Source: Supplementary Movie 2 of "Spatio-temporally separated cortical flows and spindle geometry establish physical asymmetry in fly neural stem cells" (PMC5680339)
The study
The authors film asymmetrically dividing neural stem cells (neuroblasts) of the Drosophila larval brain and ask how non-muscle Myosin II behaves at the cell cortex during mitosis, using live imaging, photoconversion, photobleaching, laser cutting and mutants.

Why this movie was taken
It is a photoconversion experiment to follow one local pool of Myosin. The cell is a wild-type third-instar neuroblast, isolated in primary culture, expressing Zipper (Myosin heavy chain) tagged with mDendra2, a fluorescent protein converted by 405 nm light. Myosin was converted on the apical cortex (purple box, at the top), around anaphase onset according to the methods. Left: unconverted Myosin (white). Middle: converted Myosin (white). Right: merge, unconverted green, converted red. There is no DNA or spindle marker. The printed clock runs from 0.0 to 257.4 s over 27 frames, about 10 s apart. Scale bar 5 µm.

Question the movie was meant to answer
Where does the Myosin that was at the apical cortex go as the cell divides?

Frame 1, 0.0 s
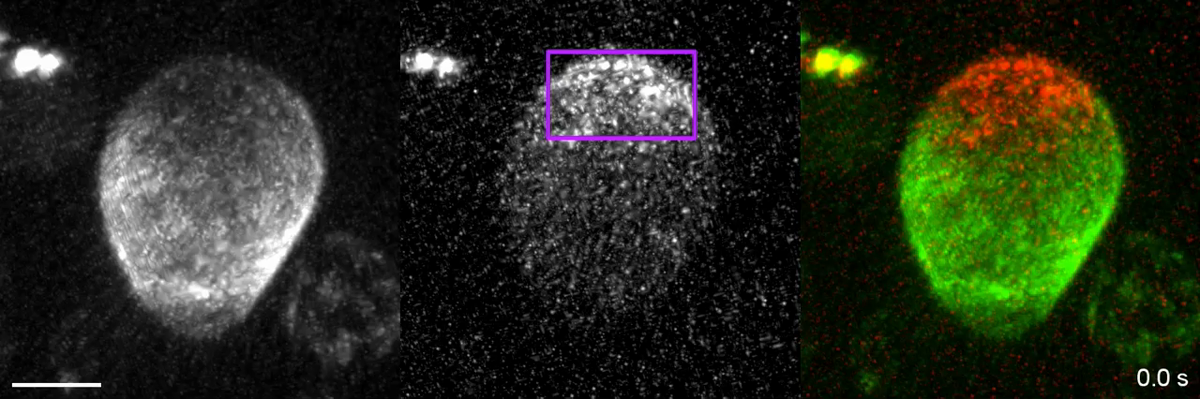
This is a neural stem cell preparing to split unequally, into a large apical neuroblast that renews itself and a small basal ganglion mother cell. Beneath its membrane lies a cortex of actin filaments pulled on by non-muscle Myosin II, whose heavy chain, Zipper, carries the tag. Other work shows that Myosin coats the whole cortex at metaphase, then leaves the apical pole before the basal one in early anaphase. Apical polarity proteins help time this loss, which lets the apical side expand while Myosin gathers at a basally shifted furrow. Loss from the apical pole could mean that Myosin detaches into the cytoplasm or that it is carried along the cortex. Converting the apical pool should help separate these: detachment would dim it in place, whereas flow would move it basally as an advancing front.

The cell is elongated and tapers basally, with no clear furrow, consistent with early anaphase, though no spindle marker confirms it. Converted Myosin forms an apical cap of bright clusters, probably groups of filaments on the cortex, with only faint signal beyond. Unconverted Myosin is already stronger along the basal flanks and in a band near the basal end, probably the future furrow region. Its apical weakness cannot yet be read as clearing, since conversion itself depletes this pool.

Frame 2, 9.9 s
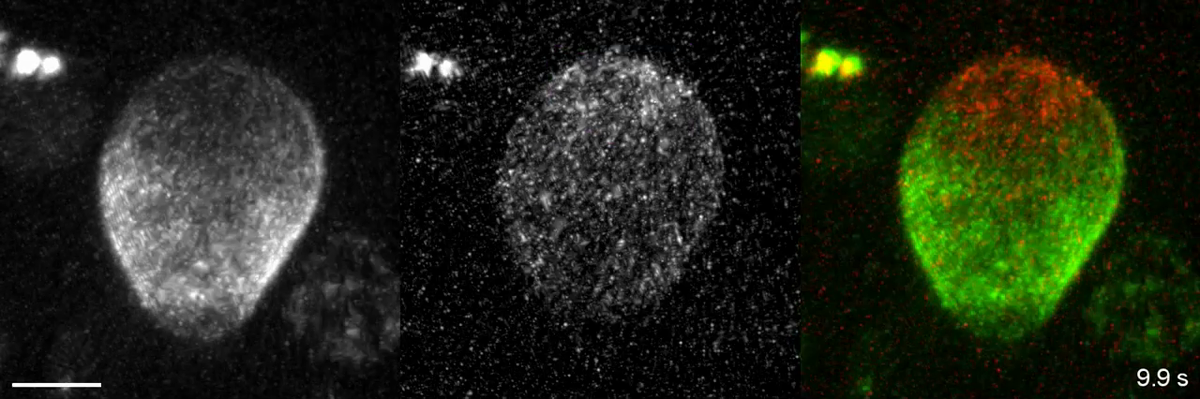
Myosin is leaving the apical cortex within seconds, but how it leaves is not yet settled. The converted cap loses roughly 40% of its brightness and its bright clusters dim where they sat, with no bright front moving down the flanks. Bleaching could account for part of this loss. Signal below the cap rises by only about 15%, because much of it was already there at 0 s, either as soluble Myosin, scattered conversion light or faint baseline signal.

The clearest gain is on the lateral cortex, where the rim just below the cap roughly doubles. That could be Myosin flowing over the shoulders. A smaller gain reaches the rim several micrometres further basally, too far for ordinary cortical flow in ten seconds, so some released Myosin has probably crossed the cytoplasm and rebound.

Unconverted Myosin has not refilled the apical pole and remains strong on the basal flanks. Simple exchange should bring in unconverted molecules, so this hints at net apical loss. No furrow has formed yet.

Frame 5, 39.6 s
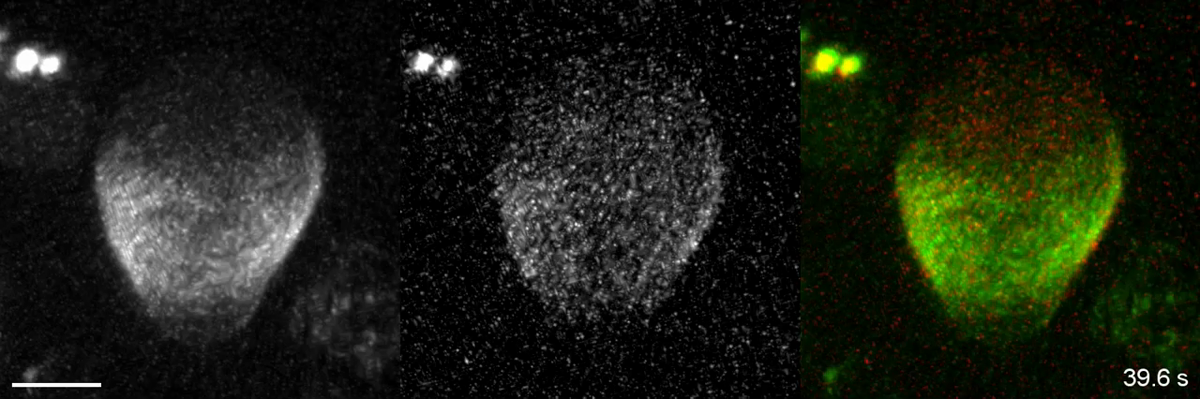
The apical cortex is clearing, and its Myosin is building up lower on the flanks, which strengthens the flow explanation. Converted Myosin fades first at the pole, then over the apical shoulders, while the lateral rim that began to gain at 10 s keeps brightening. By 39.6 s converted signal overlaps there with the unconverted pool, whose apical edge has retreated basally by about 1 µm. Bleaching alone cannot explain a gain on the flanks.

Unconverted speckle in the retreating apical margin drifts weakly toward the basal side, at roughly 1-2 µm per minute, whereas speckle nearer the basal side shows no clear shift. This suits cortical flow, probably as the stronger lateral network pulls on a weakened apical one. The converted cap clears faster than that drift, so release from the pole followed by rebinding at the flanks may also contribute; no converted cluster can be tracked.

From about 30 s, unconverted Myosin also thins at the basal tip, so basal clearing follows apical, as known from other work (PMC4544045). No furrow is evident yet.

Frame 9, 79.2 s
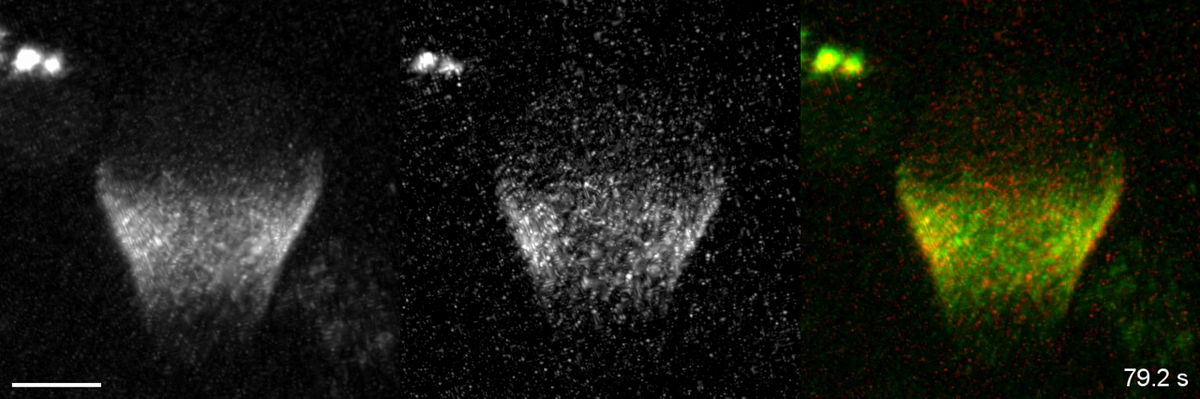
The apical half of the cortex is now almost stripped of Myosin, and both poles are handing the contractile machinery over to a broad lateral band. The apical edge of the unconverted pool retreats about 1.5 µm basally in 40 s, while the basal tip thins further. Converted Myosin clears from the apical dome to sparse speckle, and its trailing apical edge catches up with that of the unconverted band. It gains across the whole band, brightest on the flanks from about 59 s.

Within the band, the converted share is highest near the apical margin and falls toward the basal side. Basal-directed cortical flow predicts this order, whereas recapture from a well-mixed cytoplasm should label the band more evenly. Myosin released into the cytoplasm could still be recaptured there, probably where Rho signalling activates it, as known from other dividing cells. The uneven flanks, one brighter than the other, mildly favour local delivery, but the signal is noisy.

The apical cortex has probably become softer and able to expand, although no membrane marker shows that. The flanks remain nearly straight, so Myosin is concentrating before visible furrowing.

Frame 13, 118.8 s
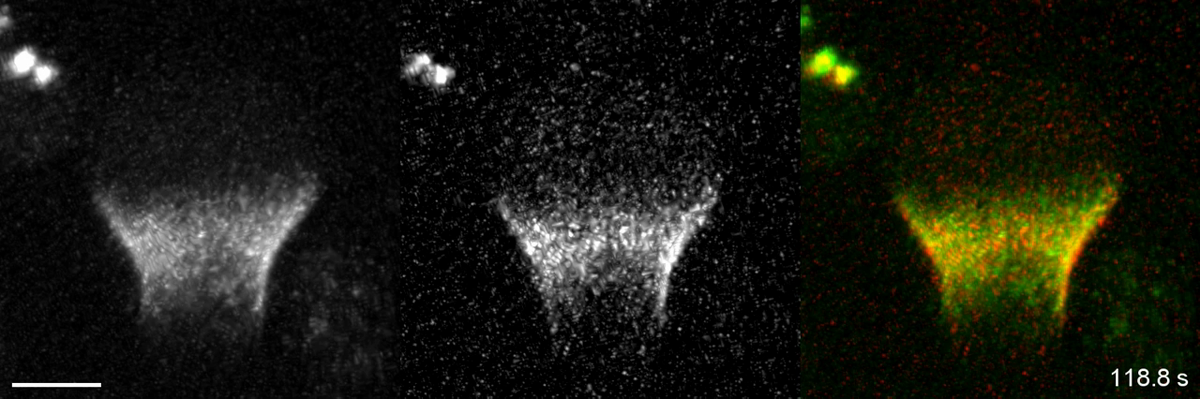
The neuroblast is beginning to furrow, and Myosin that started apically is joining the contractile band. The previously straight flanks bend inward from about 90-100 s and are clearly concave by 118.8 s, well toward the basal side. This fits a basally shifted furrow that will leave the larger apical share to the neuroblast. Probably Myosin filaments are sliding actin within the band, tightening it around the cell.

Converted Myosin grows denser along both flanks and across the band, while the band's apical edge retreats less than another 1 µm and stops moving by about 99 s. The converted share is now highest in the middle of the band, lower toward the basal side and also lower along the apical fringe. Converted Myosin has therefore moved deeper into the band than at 79.2 s, as expected if flow carries it into the furrow or the tightening furrow gathers it. Unconverted Myosin at the apical fringe may come from apical cortex outside the converted box, or from exchange, so the order within the band no longer separates flow from recapture cleanly. Converted signal also runs along one flank to the basal edge. Sparse converted speckle persists in the apical half, but no cortical cap re-forms there.

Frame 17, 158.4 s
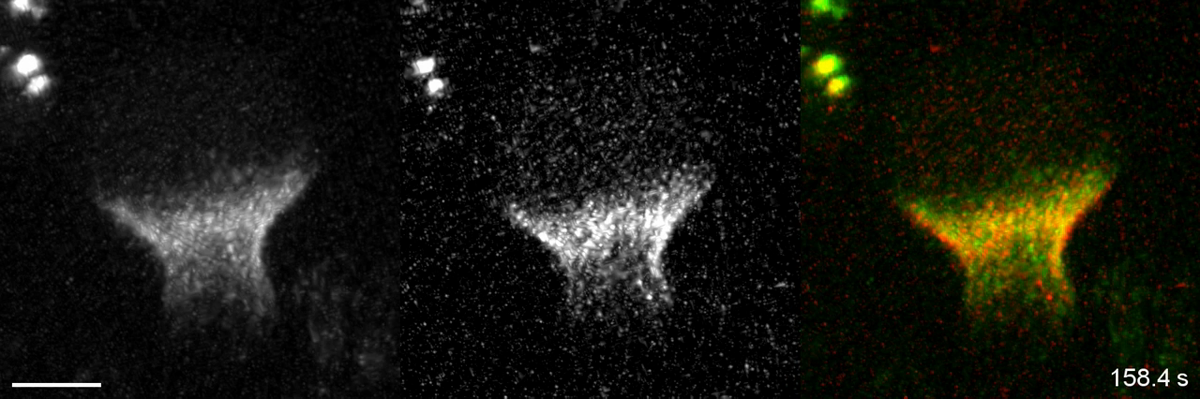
The contractile band is now constricting, and Myosin that began at the apical pole is part of the machinery doing it. The neck narrows steadily from roughly 7 to 5.5 µm in 40 s. One flank moves in while the other hardly moves, though slight drift or tilt of the cell may contribute. Below the neck the flanks have gone from nearly straight to slightly flared, so the smaller basal daughter is starting to take shape.

The band now compacts mainly from its basal side. The basal edge of both pools advances about 1.3 µm toward the neuroblast, and the long converted streak on one basal flank shortens toward the neck. Basal cortex is probably being drawn apically into the furrow, although local turnover could also strip it. The apical edge shifts only slightly, toward the pole, so bulk apical clearing is over and local contraction dominates. Converted Myosin gathers in the neck and the shoulders just apical to it, while unconverted Myosin is relatively stronger both basally and along the apical fringe. The apical cortex stays bare, probably letting it yield as the furrow squeezes the cytoplasm.

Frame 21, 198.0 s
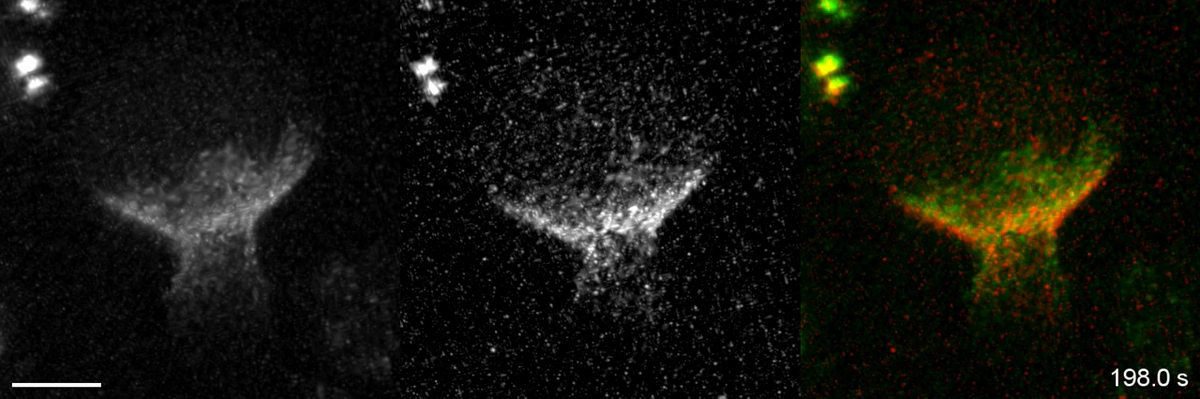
The contractile band is tightening into a narrower furrow, while some Myosin now appears to spread back onto the neuroblast side. The neck shrinks from about 5.5 to just over 4 µm, and the neuroblast's basal shoulders draw inward, sharpening the step to the smaller daughter.

Converted Myosin compacts from a broad band into a thin crescent along those shoulders and across the neck, and both pools fall to about half in the basal daughter. Some of the Myosin that began apically therefore remains in the contractile machinery.

From about 178 s, patchy Myosin, mostly unconverted but with some converted signal, extends apically from one shoulder, about 2 µm by 198 s. This may be Myosin flowing out of the furrow, as reported at mid-cytokinesis in larval neuroblasts (PMC5569077), or local recruitment; cell tilt could exaggerate it. The fringe grows on the apical side where unconverted Myosin was already relatively stronger, so the first Myosin to spread back is probably that outer part of the band rather than the converted core of the furrow. The apical pole stays bare.

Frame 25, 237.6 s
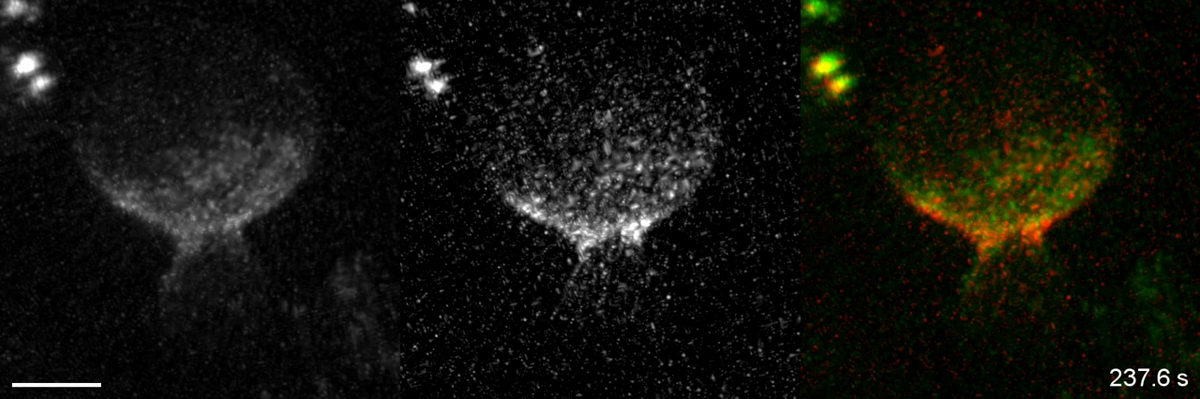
Myosin is now spreading from the furrow back over the neuroblast, and part of it is the Myosin that began at the apical pole. Both pools extend apically over the neuroblast's basal half: converted clusters appear beyond the crescent by about 218 s, then spread into a broad speckled field by 237.6 s. Unconverted Myosin climbs one shoulder by a few micrometres and more faintly lines the other, making the earlier tilt explanation less likely. Outward cortical flow fits, but local recruitment from the cytoplasm could produce the same pattern, because no cluster can be followed continuously.

The neck narrows only from about 4 to 3.5 µm, slower than before, while the converted crescent thins and its brightest signal concentrates at the two sides of the neck. The neuroblast's straight, sloping shoulders become convex as it rounds up, probably helped by the returning cortical tension. Both pools weaken in the basal daughter, though bleaching or focus may contribute. Most of the apical pole still lacks a strong Myosin cortex.

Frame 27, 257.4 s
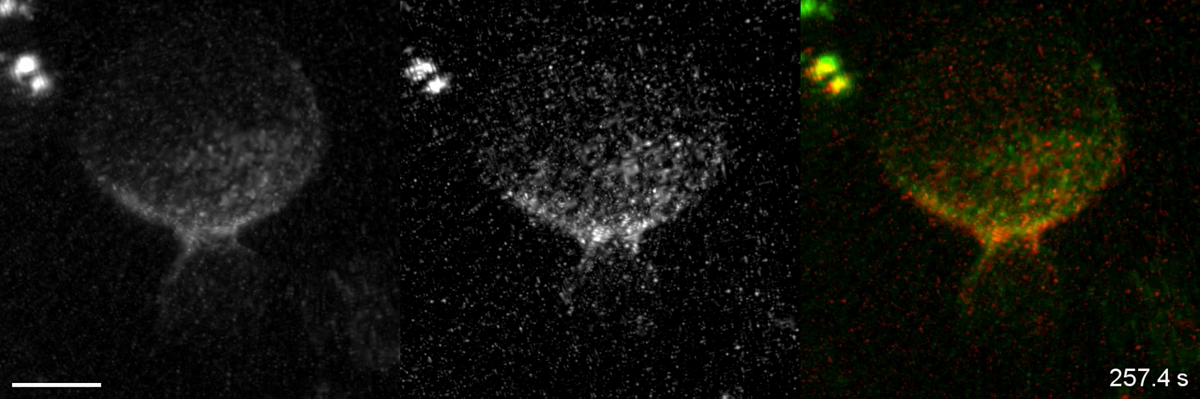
Myosin is re-covering the neuroblast as the furrow keeps closing slowly. Unconverted Myosin now traces a faint rim up both flanks, clearest on one side almost to the apical shoulder, and the neuroblast looks rounder, probably as contractile tension returns to its cortex. Converted Myosin loses its sharp crescent: the dense streak along one basal shoulder breaks into speckle that spreads slightly apically, while its brightest patches stay at the neck and draw closer together. The neck narrows only from about 3.5 to 3 µm, so division is incomplete when the movie ends.

Dispersal beside the furrow fits outward cortical flow, but turnover with rebinding, plus bleaching, could also contribute. Little converted signal reaches the apical pole, so the returning rim is probably mixed Myosin rather than the original cap restored.

Over the whole movie, apical Myosin leaves the pole, enters the lateral band and furrow, then partly returns to the neuroblast's basal half. Early basal-directed flow remains the best-supported route, with some passage through the cytoplasm not excluded.

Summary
The neuroblast divides unequally by clearing Myosin from its poles, at different times, and concentrating it in a basally shifted contractile band. At 0 s converted Myosin caps the apical cortex. The cap dims by about 40% in 10 s while the lateral rim below it gains, and the basal tip begins to clear from about 30 s. By about 80 s the apical half is nearly bare and both pools share a broad lateral band. The flanks bend inward from 90-100 s, so Myosin gathers before furrowing is visible. The band then compacts, mainly from its basal side, and the neck narrows from roughly 7 µm at 118.8 s to about 3 µm at 257.4 s. The bare apical cortex is probably softer, letting that side yield, although no membrane or tension marker shows this. From about 178 s Myosin spreads back over the neuroblast, which rounds up, probably as cortical tension returns. Division is incomplete at the end.

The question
Apical Myosin leaves the pole, reaches the flanks and becomes part of the furrow; some later spreads back over the neuroblast's basal half. The movie answers the destination clearly: compare 0.0, 39.6, 118.8 and 198.0 s, then 257.4 s for the return. It answers the route only partly. Flank gain during apical clearing, weak basal drift of unconverted speckle in the retreating margin, and a converted share that falls from apical to basal within the band at 79.2 s favour basal cortical flow. By 118.8 s that share peaks in mid-band, so later order does not separate the routes. Faint converted signal is already widespread at 0 s, no converted cluster can be tracked, and release followed by recapture could contribute.

Companion movies from the study support flow. In an intact brain, an apical pool passes down both flanks into the furrow; a lateral pool stays compact as it moves there; a basal pool moves apically into it. The membrane protein Gap43 instead spreads over the whole surface without gathering at the furrow, so lateral spread in the membrane alone does not explain the Myosin pattern.

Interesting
First, faint converted signal fills the cell at 0 s, at about a fifth of the cap's brightness, and rises only about 15% by 10 s. It may reveal soluble Myosin beside a slower filament pool. Confidence is low: scattered conversion light or baseline signal could mimic it, and the Gap43 cell shows faint whole-cell signal before conversion, whereas the basally converted Myosin cell shows almost none far from its box. Test: image before conversion, convert cytoplasm alone, and compare assembly-defective Myosin.

Second, returning Myosin favours the neuroblast while the basal daughter dims, as also seen in the companion cell converted basally. Other work finds outflow into both daughters (PMC5569077), so they may differ in its amount or timing. Confidence is moderate for the asymmetry, because focus and bleaching could weaken the basal signal, and low for the cause. Test: convert the furrow pool late, measure it in three dimensions with a membrane marker, and repeat in polarity mutants.

Third, neck narrowing slows from about 2 µm per minute before 198 s to a little over 1 µm per minute after it, as Myosin disperses. Lost contractile force could explain this, but so could resistance from the central spindle. Confidence is low in one cell. Test: image Myosin, membrane and microtubules together, then cut the spindle or inhibit Rho kinase late.

